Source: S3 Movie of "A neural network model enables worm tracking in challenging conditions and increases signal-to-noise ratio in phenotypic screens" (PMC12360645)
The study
The authors train a neural network, DeepTangleCrawl (DTC), adapted from a model made for swimming worms, to find the posture of C. elegans crawling on agar with bacterial food. It takes short clips of 11 frames rather than single images. They compare it with other trackers, including their older program, Tierpsy.

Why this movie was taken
It is an example of a single coiling worm, a posture in which the body touches or crosses itself. The worm is the dark object on a pale background in one enlarged grayscale panel. The red line is the skeleton (estimated body midline) computed by DTC, not a fluorescent marker. Strain or drug treatment is not stated for this clip; neither is which end is the head. The other small dark objects are not identified. Recordings in the study were made at 25 frames per second and 12.4 µm per camera pixel; no clock or scale bar is seen in the frames supplied, the playback speed is not stated, and many movie frames are repeats.

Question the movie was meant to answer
How does the computed skeleton compare with the visible body as the worm changes posture, including when it touches itself?

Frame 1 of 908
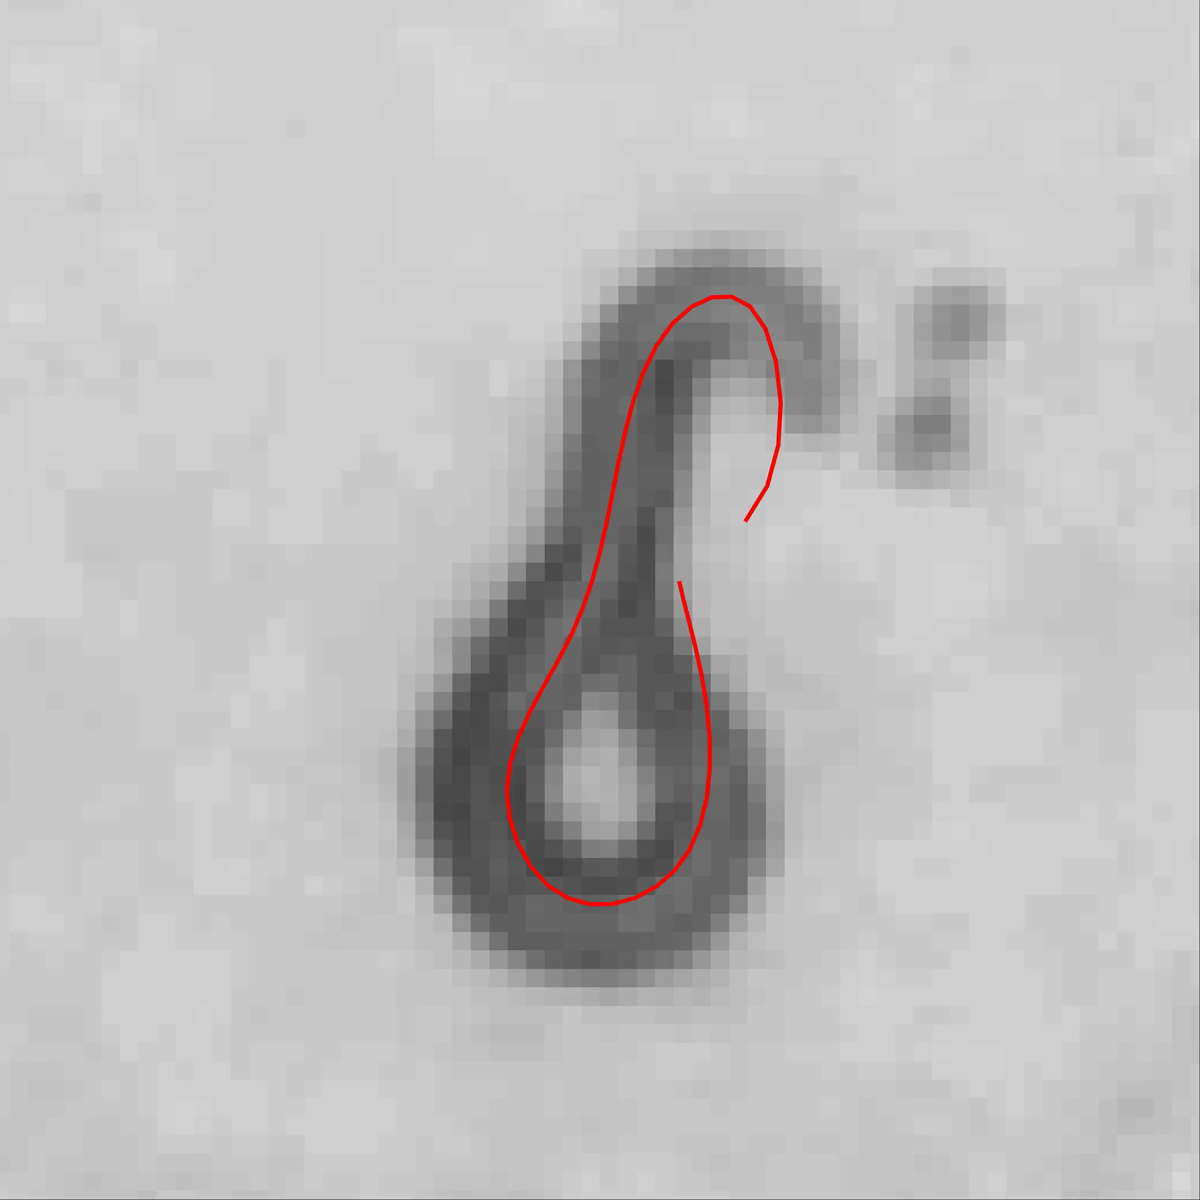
The animal is a single *C. elegans*, a tube of tissue under internal pressure inside a flexible cuticle. On agar it normally lies on its side and crawls by passing dorsoventral bends along its body. From other work, cholinergic motor neurons excite the body-wall muscle on one side while GABAergic neurons relax the opposite side, and stretch feedback helps the bend travel. Very deep bends can bring the body against itself, as in omega turns used to reorient, or in coiling caused by some mutations and drugs. The clip tests whether a computed midline can still follow the body then, when its outline no longer separates one segment from another.

The worm is now strongly curled at both ends: one half closes into a loop around a small patch of agar, and the free end hooks over toward the same side, with a shallow counter-bend in the neck between them. The neck is only about one body-width wide, so the returning end probably stops near the point where the loop closes instead of running up beside it; contact and crossing cannot be told apart here. The skeleton captures this loop-and-hook plan but not its exact position: it hugs the loop's inner side, overshoots the hooked tip, and leaves the other end beside the body on bare agar. A still frame cannot show whether the coil is tightening or opening.

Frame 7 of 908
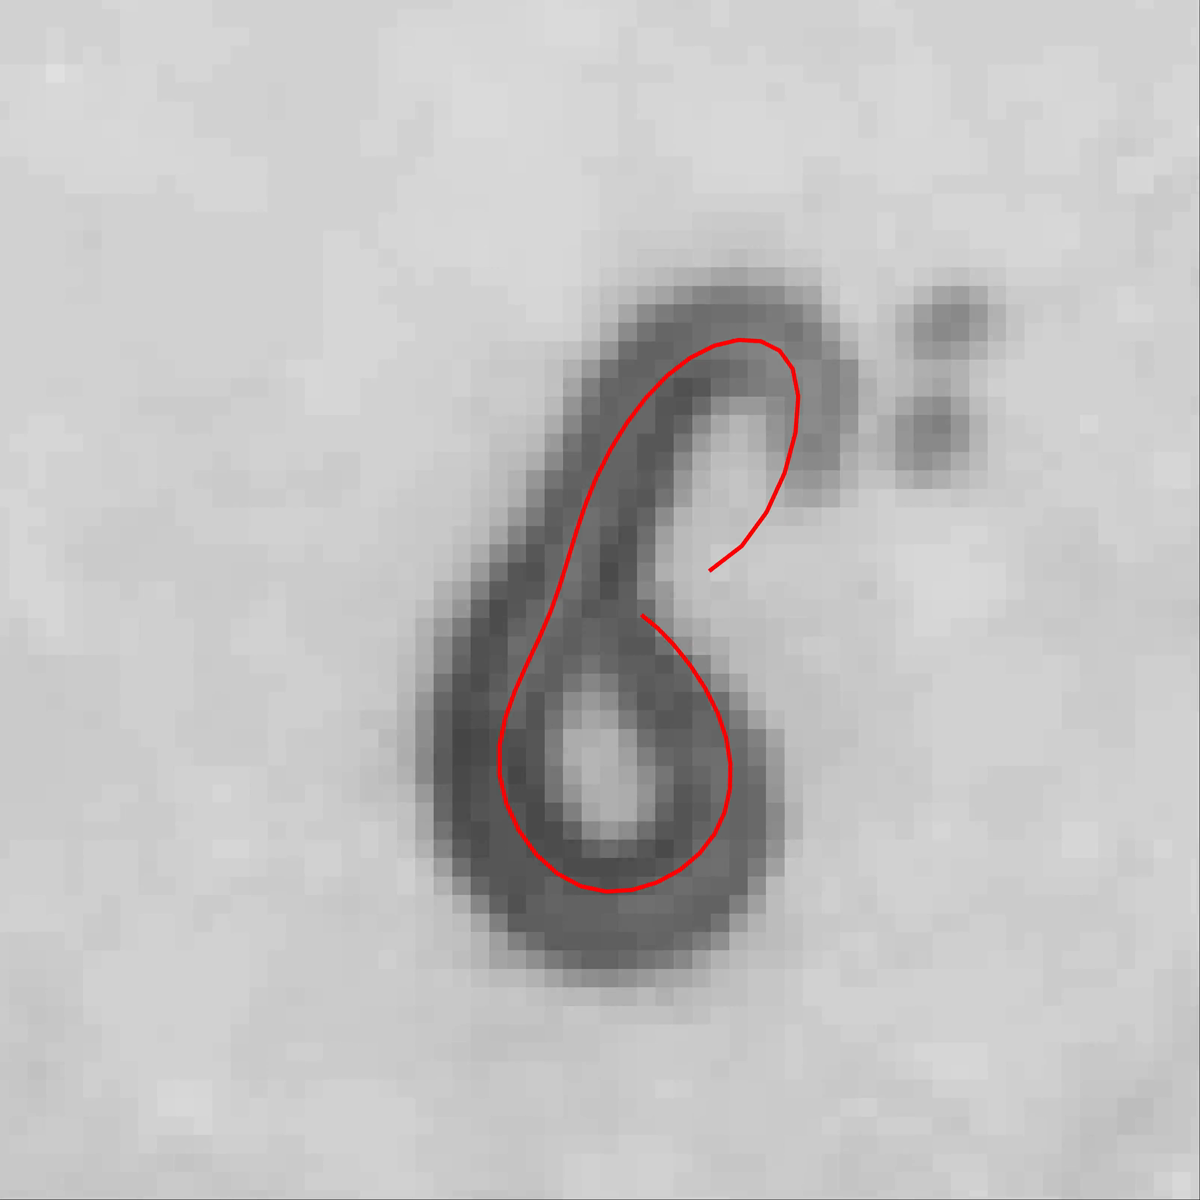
The worm holds its loop closed while reshaping the hooked part of its body. The agar inside the loop stays about the same size, so the coil is neither clearly tightening nor opening. The neck swings away from the hook's open side and curves more gently into it. The free tip reaches farther back toward the loop, leaving more body beyond the top of the bend. Neighbouring agar specks stay in place, so this is real movement.

Muscle on the hook's concave side is probably shortening as the opposite side relaxes, with the bend's peak shifting along the body away from the tip. The tip could instead be pulling the body forward, but the loop's closure does not clearly show the other end withdrawing.

The skeleton follows the swing and now sits nearer the middle of the loop's flanks. It still overshoots the hooked tip, and its other end stops at the body's edge where the loop closes.

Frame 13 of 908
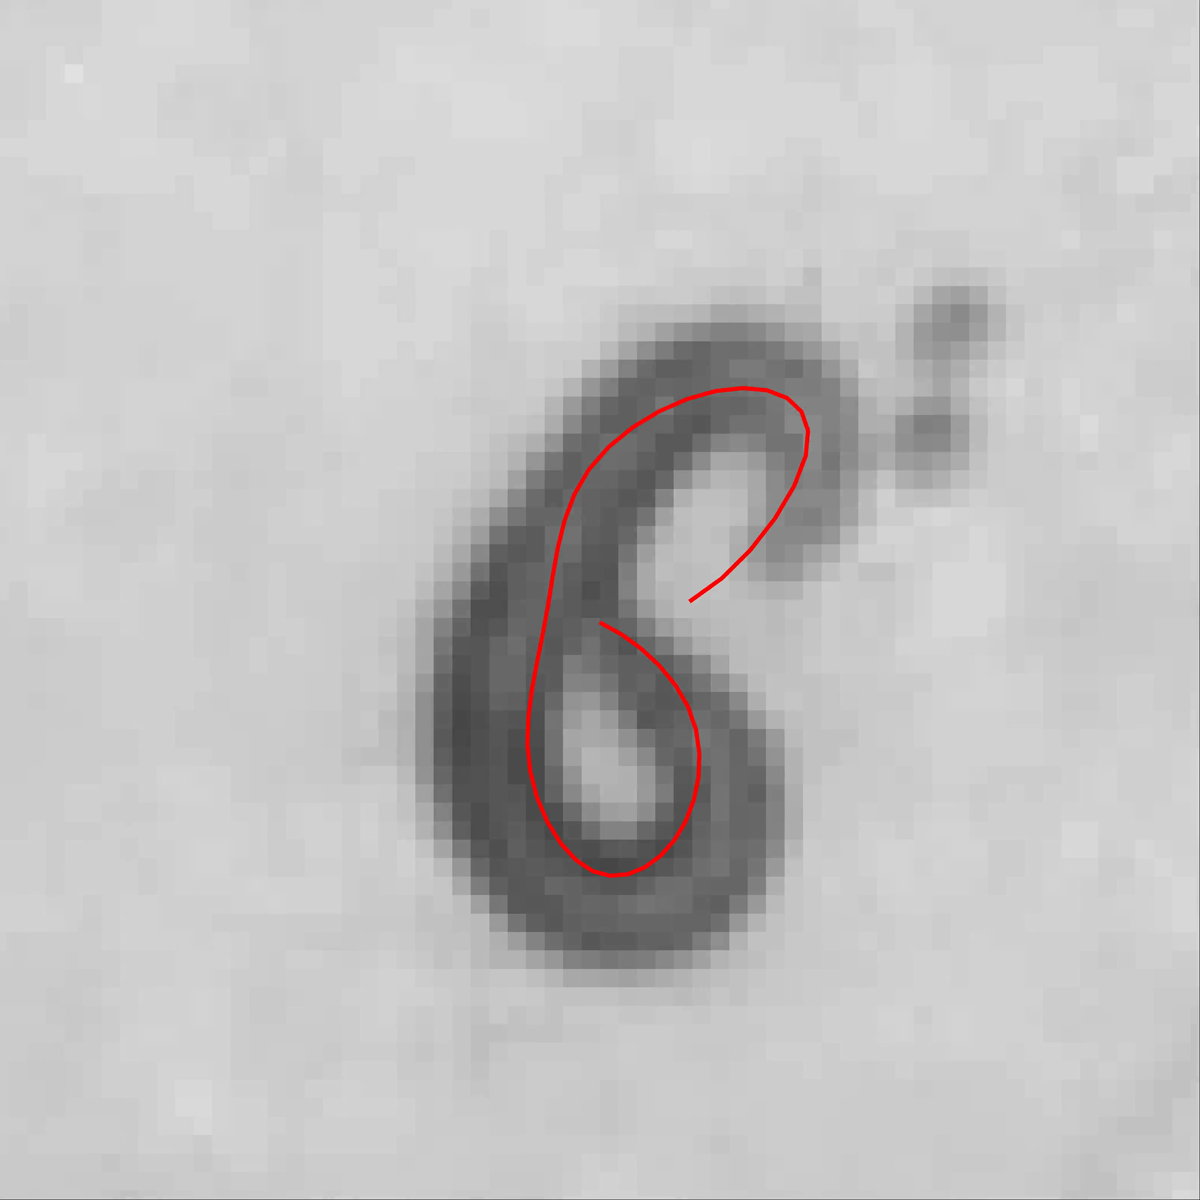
The worm is curling its free end farther back toward the loop, steadily over this interval. The hook's top drops toward the loop, its open pocket widens, and the outer flank joining hook and loop loses its inward dip to become a smooth C. Tip-first sliding alone would leave that track in place, so the body is also reshaping sideways. Muscle on the inner side probably now shortens along this joining stretch while the outer side relaxes. The loop stays closed around a similar patch of agar, and the other end does not visibly withdraw.

The skeleton captures the lost counter-bend and the contact, but still overshoots the tip and shrinks onto the loop's inner edge, suggesting a tightening the body does not show.

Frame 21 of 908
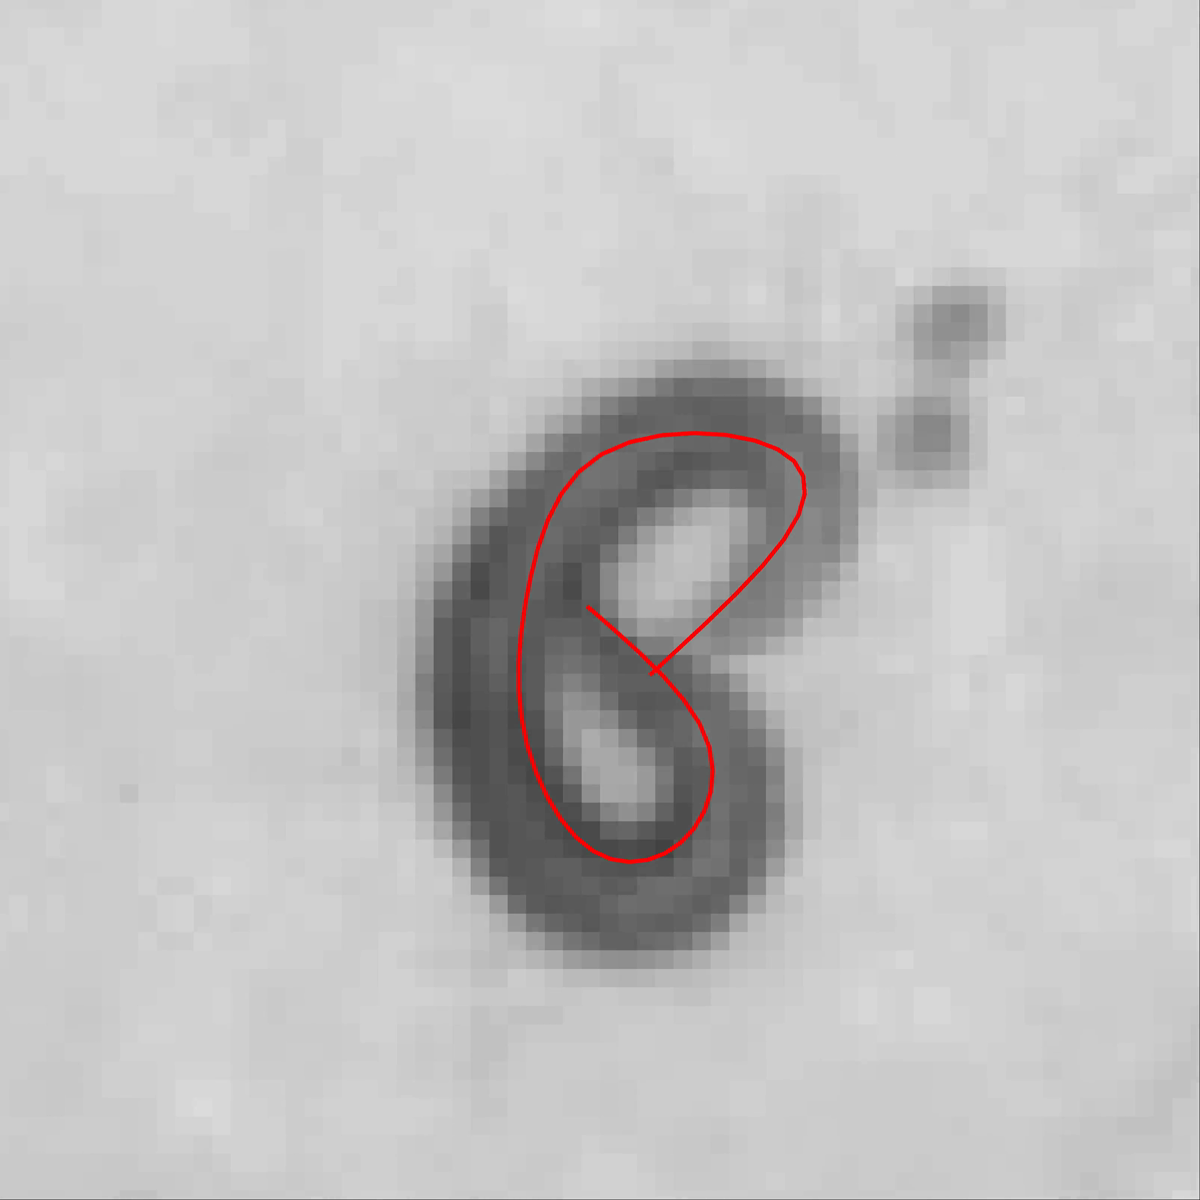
The worm has brought its free end back to its own body, so a second part now touches, or nearly touches, itself. The paler tip advances steadily toward the shoulder of the closed loop, and by the end only a faint grey bridge separates the hook's pocket from open agar. The hook's top drops while its joining flank bulges outward, so the bend is still deepening along that stretch, probably by continued shortening of inner-side muscle. The closed loop keeps its outline and its agar patch narrows somewhat, so most of the movement is in the hook half.

The moving end is paler than the rest for about 150 µm, perhaps because it lies beyond the granule-rich intestine. The pharynx of a young adult is about 130 µm long (PMC4856095), so that length would fit a head leading the turn, but a tapering tail could also look pale.

The skeleton follows the curl but now crosses its own other end. The image supports contact at most: the visible tip stops near the loop's edge, so the crossing probably reflects the same overshoot as before.

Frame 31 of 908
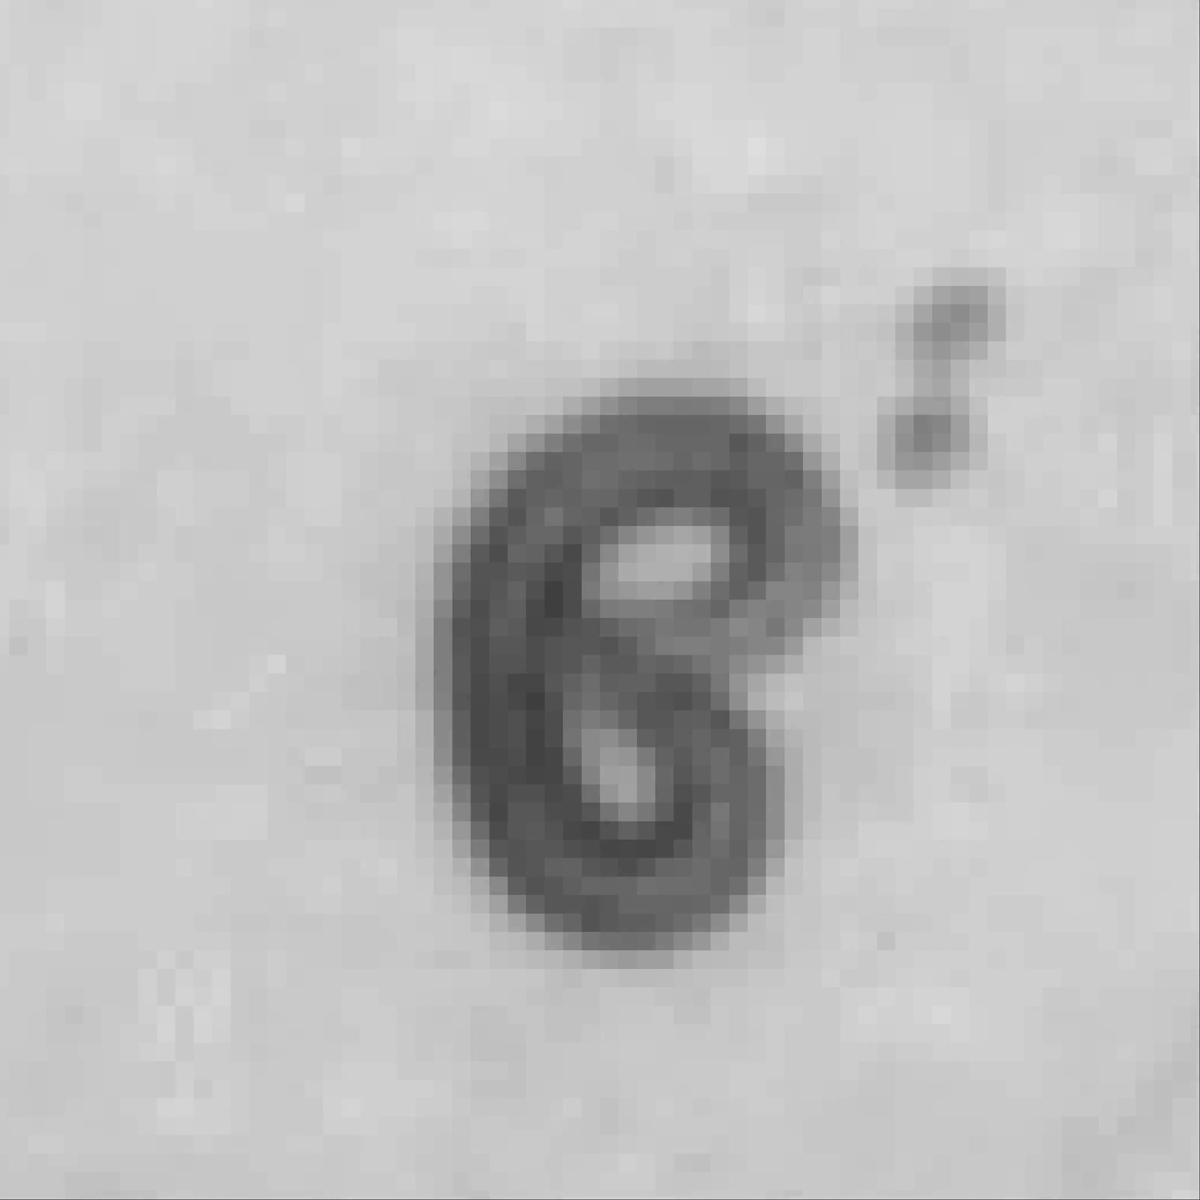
The worm finishes closing its second loop: the paler free end slides inward along the loop's shoulder until it forms the floor of the hook's pocket, sealing in a smaller, flatter patch of agar. The first loop's patch also shrinks, to less than half its size at the start of the interval, so the whole posture is now tightening, while a notch outside still separates the two shoulders. The tip must be touching the body. The narrow band between pockets could mean that the tapered ends overlap, but which lies on top cannot be seen.

The outer outline changes only modestly while the tip advances, so the body may now be sliding along its own curve as well as bending, with inner-side muscle probably still shortened. The skeleton supports sliding by drawing back its other end as the tip moves in, but the crowded image cannot confirm that withdrawal.

The skeleton's crossing is now more plausible than when I called it overshoot. No skeleton is drawn at the end, perhaps because no prediction was accepted.

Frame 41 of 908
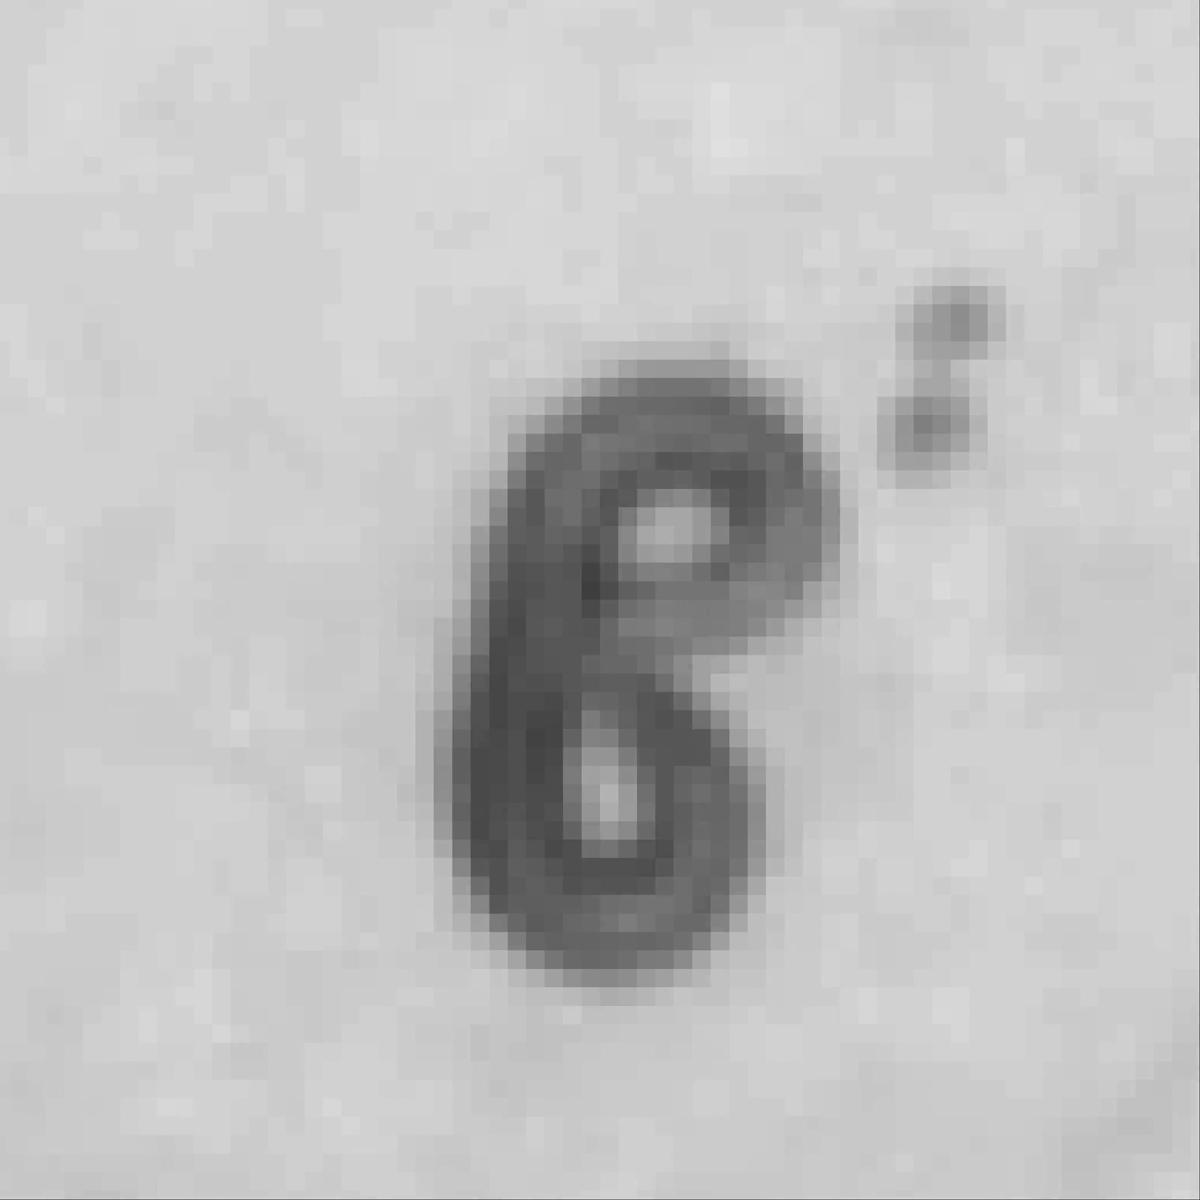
The worm is redistributing its bend: it straightens the middle of its body while curling the hooked end more tightly. The joining flank flattens from a C toward a nearly straight stretch, and the two loops move apart along it. The hook's pocket shrinks to about half and becomes rounder, mostly before the end of the interval, while the first loop's pocket lengthens and roughly doubles. So the whole-body tightening has ended: one half tightens as the other loosens.

Inner-side muscle is probably relaxing in mid-body, or outer-side muscle contracting, while inner-side shortening persists around the hook. Whether this is a travelling bend is still unclear.

The paler tip still seals the hook's pocket, reaching the flank. The notch between the loops deepens, and the darker end now seems to lie beside the tip more than across it. That end may have drawn back, but overlap cannot be excluded.

No skeleton is drawn in any frame examined here, so the gap is not momentary; this coiled phase has no displayed midline to compare with the body.

